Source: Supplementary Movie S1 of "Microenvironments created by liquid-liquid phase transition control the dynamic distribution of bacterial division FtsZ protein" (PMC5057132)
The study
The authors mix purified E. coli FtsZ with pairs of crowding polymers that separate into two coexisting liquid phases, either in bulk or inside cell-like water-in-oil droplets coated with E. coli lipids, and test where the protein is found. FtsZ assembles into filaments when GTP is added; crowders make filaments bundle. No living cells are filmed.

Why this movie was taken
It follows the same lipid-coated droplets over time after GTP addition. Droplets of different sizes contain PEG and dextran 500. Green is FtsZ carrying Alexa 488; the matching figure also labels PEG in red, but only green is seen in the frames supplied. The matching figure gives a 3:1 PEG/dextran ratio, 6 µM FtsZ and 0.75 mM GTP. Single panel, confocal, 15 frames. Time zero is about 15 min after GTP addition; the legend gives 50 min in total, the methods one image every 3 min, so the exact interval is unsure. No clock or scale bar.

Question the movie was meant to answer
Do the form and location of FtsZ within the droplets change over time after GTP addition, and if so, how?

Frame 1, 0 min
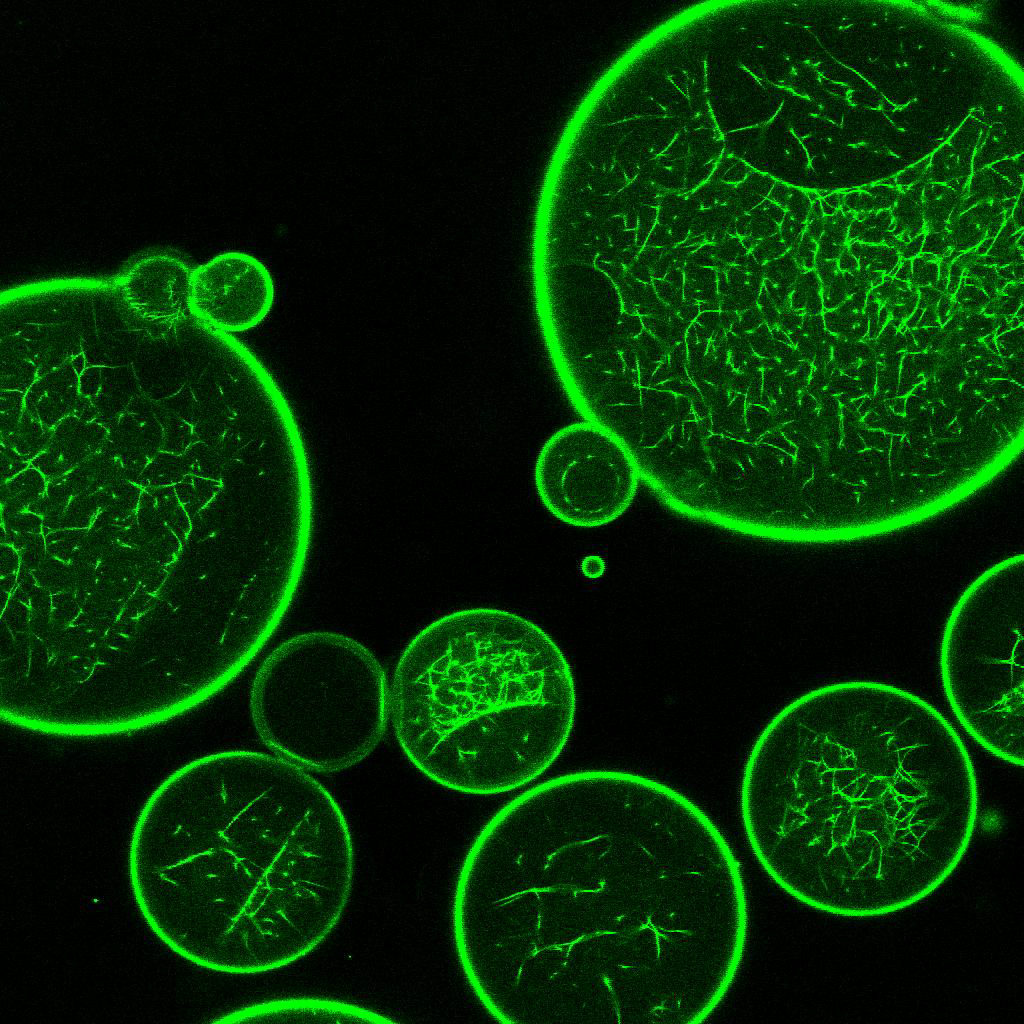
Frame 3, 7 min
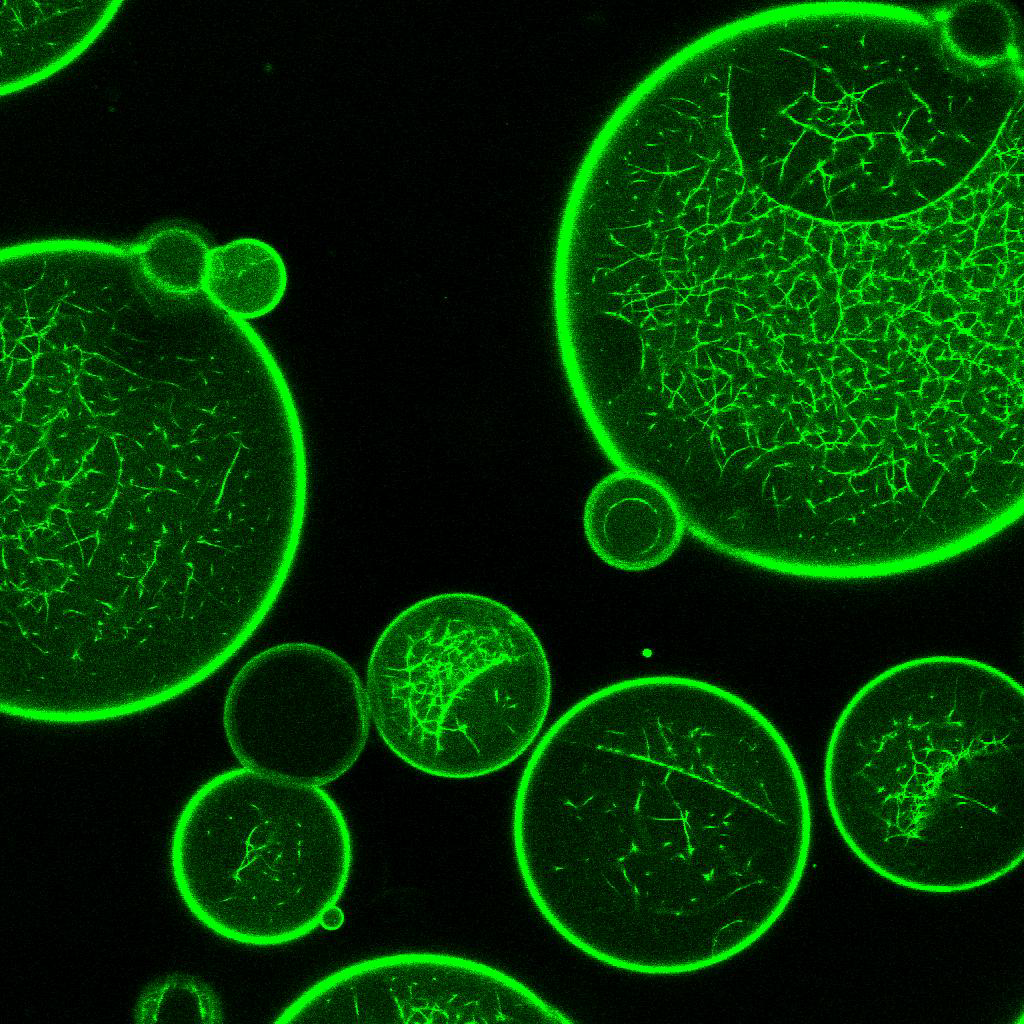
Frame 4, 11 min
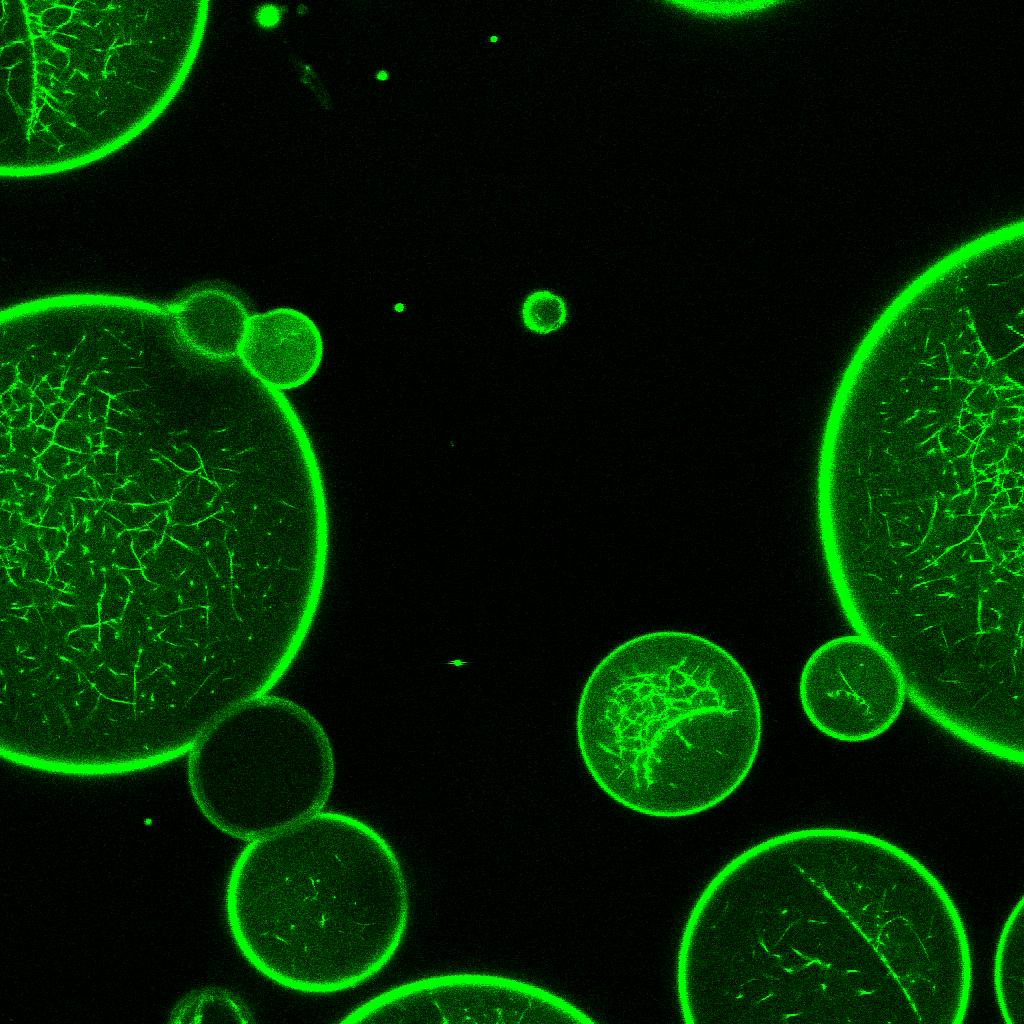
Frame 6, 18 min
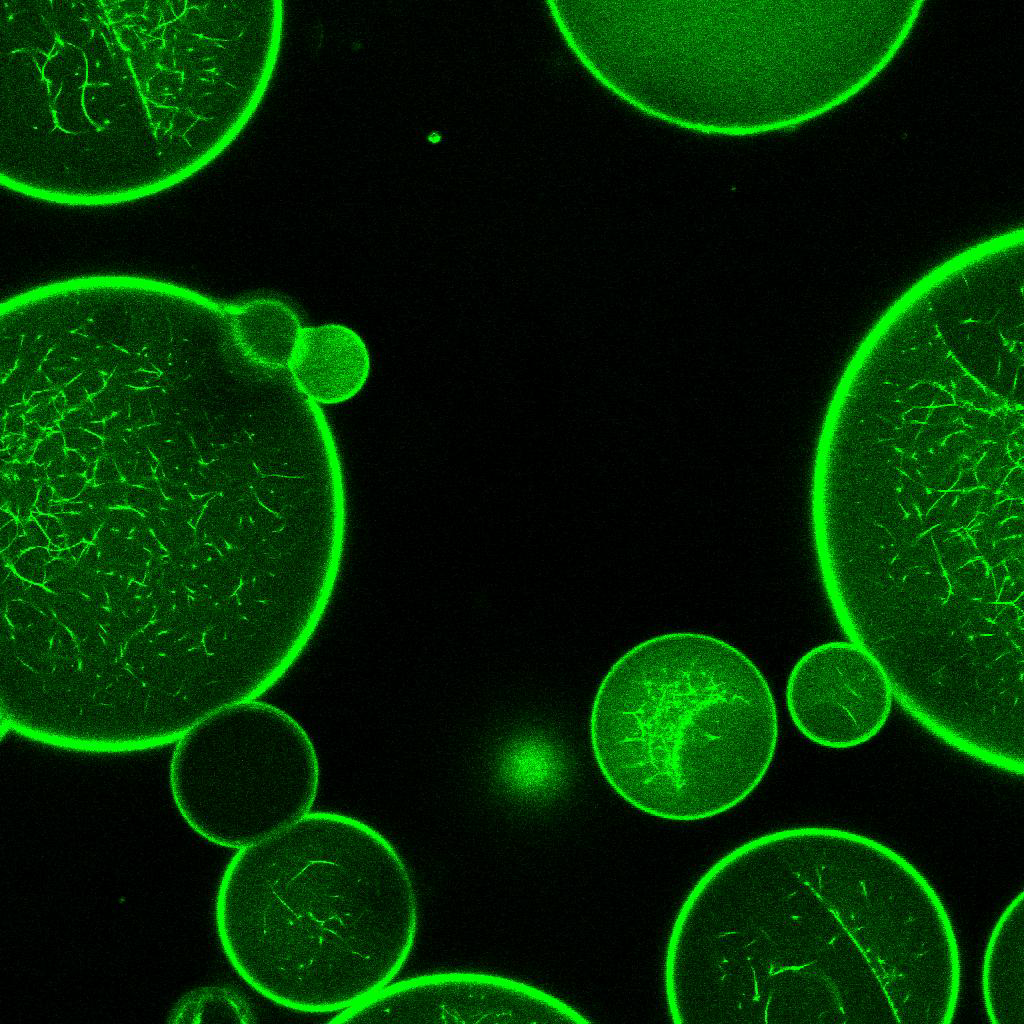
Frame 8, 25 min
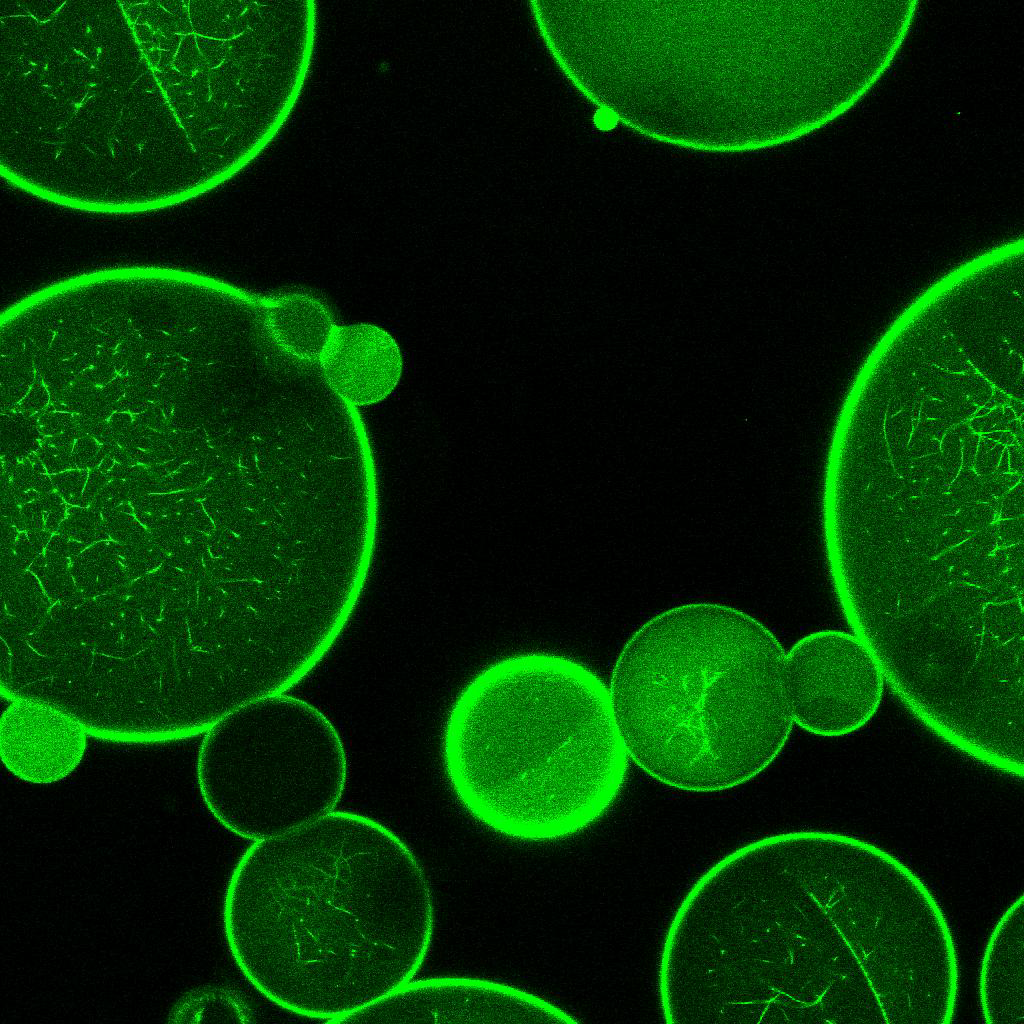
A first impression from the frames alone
FtsZ disassembles on a separate clock in each droplet, with bright droplets clearing before dim ones of similar size. Seen: the small bright droplet loses its bundles by about 14 min and the mid-sized one by 32-36 min. The large droplets thin out by 39-50 min, while dim droplets similar to or larger than the mid-sized one keep remnants at 50 min. A droplet entering view holds only diffuse FtsZ at 14 min and stays that way. Known: FtsZ hydrolyses GTP and polymer is lost when GTP runs out, so in a sealed compartment more protein should exhaust a fixed GTP supply sooner. Inference: each droplet works as its own timer set by its FtsZ:GTP ratio, with encapsulation variability spreading the times. Surface-to-volume ratio and phase ratio are rival causes.

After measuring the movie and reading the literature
Brighter FtsZ droplets tend to lose filaments sooner
In one field of sealed droplets holding the bacterial protein FtsZ, the five brightest of ten measured droplets had lost their filaments by 39 minutes and the five dimmest had not, which fits each droplet using up its own GTP but does not prove it.

FtsZ filaments live on GTP: they hydrolyse it, and when it runs out they fall apart into diffuse subunits. The first reader proposed that each sealed droplet runs its own clock, brighter droplets finishing first. The deciding tests (calibrated FtsZ, GTP measurement or regeneration, titration) cannot be run on this movie, so the cause stays inferred.

The staggered clearing is seen. With the interval corrected to 3 min, 5 of 5 droplets brighter than 100 had cleared by 39 min after GTP and 0 of 5 dimmer ones had: they took 48, 51, 54, 57 and beyond 57 min. Three of three size-matched pairs agree (D/G, L/H, K/J). Final brightness against clearing time gives rho -0.79 (n=9, p 0.014); radius gives 0.54 (p 0.14).

Several measurements go the other way. Without the two smallest droplets the brightness correlation has p 0.055 (radius then 0.14). Time to half loss follows radius (0.68, p 0.06) more than brightness (-0.49, p 0.22). K is barely brighter than A yet cleared at least 21 min earlier, and before four brighter droplets. The two smallest are in reverse order. This is one field of ten droplets.

Circularity is a danger, since disassembly brightens the interior: D doubles. Comparing all at the end mostly removes this; frame-1 means point the same way (rho -0.71, p 0.08). Remnants pasted into bright D and L were still detected, with partial loss in L.

The likeliest cause is uneven FtsZ loading against similar GTP, at about 50%. The aqueous mix held FtsZ and GTP before emulsification, and brightness differs within the same phase across droplets. A published turnover of 4.8 GTP per FtsZ per min implies about 26 min, the right order. But the log-log slope is about -0.4 to -0.5, not -1. Size, uneven GTP and exchange remain open.

No other movie is an independent repeat. In PEG/DNA, one of four similar-sized droplets with bundles cleared, the brightest; the authors ascribe variable timing there to size.

The paper reports GTP depletion in PEG/dextran and variability only in PEG/DNA; Fig. 7a follows one droplet. Its statement that all vesicles depolymerized is not fully borne out by Movie S2, where H and J still hold bundles. What is left as new is modest: in this field, final clearing follows brightness better than radius. Calibrating FtsZ per droplet and adding GTP regeneration would test the cause.

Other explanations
1. Size or surface-to-volume ratio (about 20% as main cause; likely a contributor). For: the three smallest droplets (C, E, D) all clear early; half-loss time follows radius (rho 0.68, p 0.06); the authors suggest size for PEG/DNA; in S4 small bright droplets are bundle-free. Against: large L and K clear before smaller G and H; radius rho is 0.14 without C and E.

2. Uneven GTP, or exchange between touching droplets (about 15%). For: K is an exception; GTP was not imaged; L, D and E touch in a chain and all clear at 33-39 min. Against: it does not by itself predict the brightness order; C is not in that chain, and G touches others yet clears late.

3. Brightness is the result of clearing (about 5% as the whole story). For: D's median goes 82 to 162 as bundles vanish. Against: the order holds when all are compared at frame 15, nearly cleared; frame-1 means point the same way but only at p 0.08.

4. Optics: focus, shadowing, rim haze in small droplets, bright background hiding bundles (about 5%). For: C and M; brightness changes with depth in S2. Against: paste test; D and L stay brighter than A, B, H, J and G in the S2 planes sampled.

5. Phase ratio or PEG/dextran composition (about 5%). Not excluded; per-phase brightness still tracks clearing (rho -0.74 and -0.79, n=8).

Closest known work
Nearest: PMC5057132 (source, opened). Same droplets; reports GTP-depletion disassembly and size-attributed variability in PEG/DNA. Left as new: in this one PEG/dextran field, the order of final clearing follows interior brightness better than radius.

PMC4423959 (opened, passages): FtsZ bundles in permeable giant vesicles last over 8-16 min without SlmA-DNA; notes variable polymers between vesicles; 4.8 GTP per FtsZ per min. Differs: GTP enters from outside; no lifetime against content in the passages read.

PMC4752323 (opened, passages): bulk FtsZ with crowders; bundle lifetime depends on the crowder. Differs: bulk, one FtsZ concentration for kinetics.

PMC13266705 (opened, passages): encapsulated concentration varies between giant vesicles. Same premise; no FtsZ or timing.

PMC9400878 (opened, passages): fuel-driven coacervates in microfluidic containers; bigger coacervates live longer, fuel sets properties. Differs: chemical fuel, no per-container enzyme load.

Searches cover titles and abstracts of the open collection only; none showed single-droplet FtsZ lifetime against content.

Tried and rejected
A first bundle index with a threshold scaled to background favoured early clearing in bright droplets (brightness rho -0.89); replaced by a fixed cut with paste tests. Time to half loss by that first index went against the claim (brightness -0.49, p 0.22; radius 0.68, p 0.06); it is affected by G's changing focal plane in frames 2-5 but stays reported as contrary, and was not recomputed with the fixed cut. The noise-model fit had an unphysical negative slope, so the "4 sigma" index is not used. The 1/content law was tested and fails. Automatic tracking in S3 lost droplets c and e; hand-placed circles were used for frames 1 and 17. S3's droplet h is nearly empty and has no bundles, so it does not count as a droplet that kept them. Droplet F (median 17-21, no bundles) is excluded; it may be poor in FtsZ. I left view early, M had no bundles when first measured, and the bottom droplet was not measured.

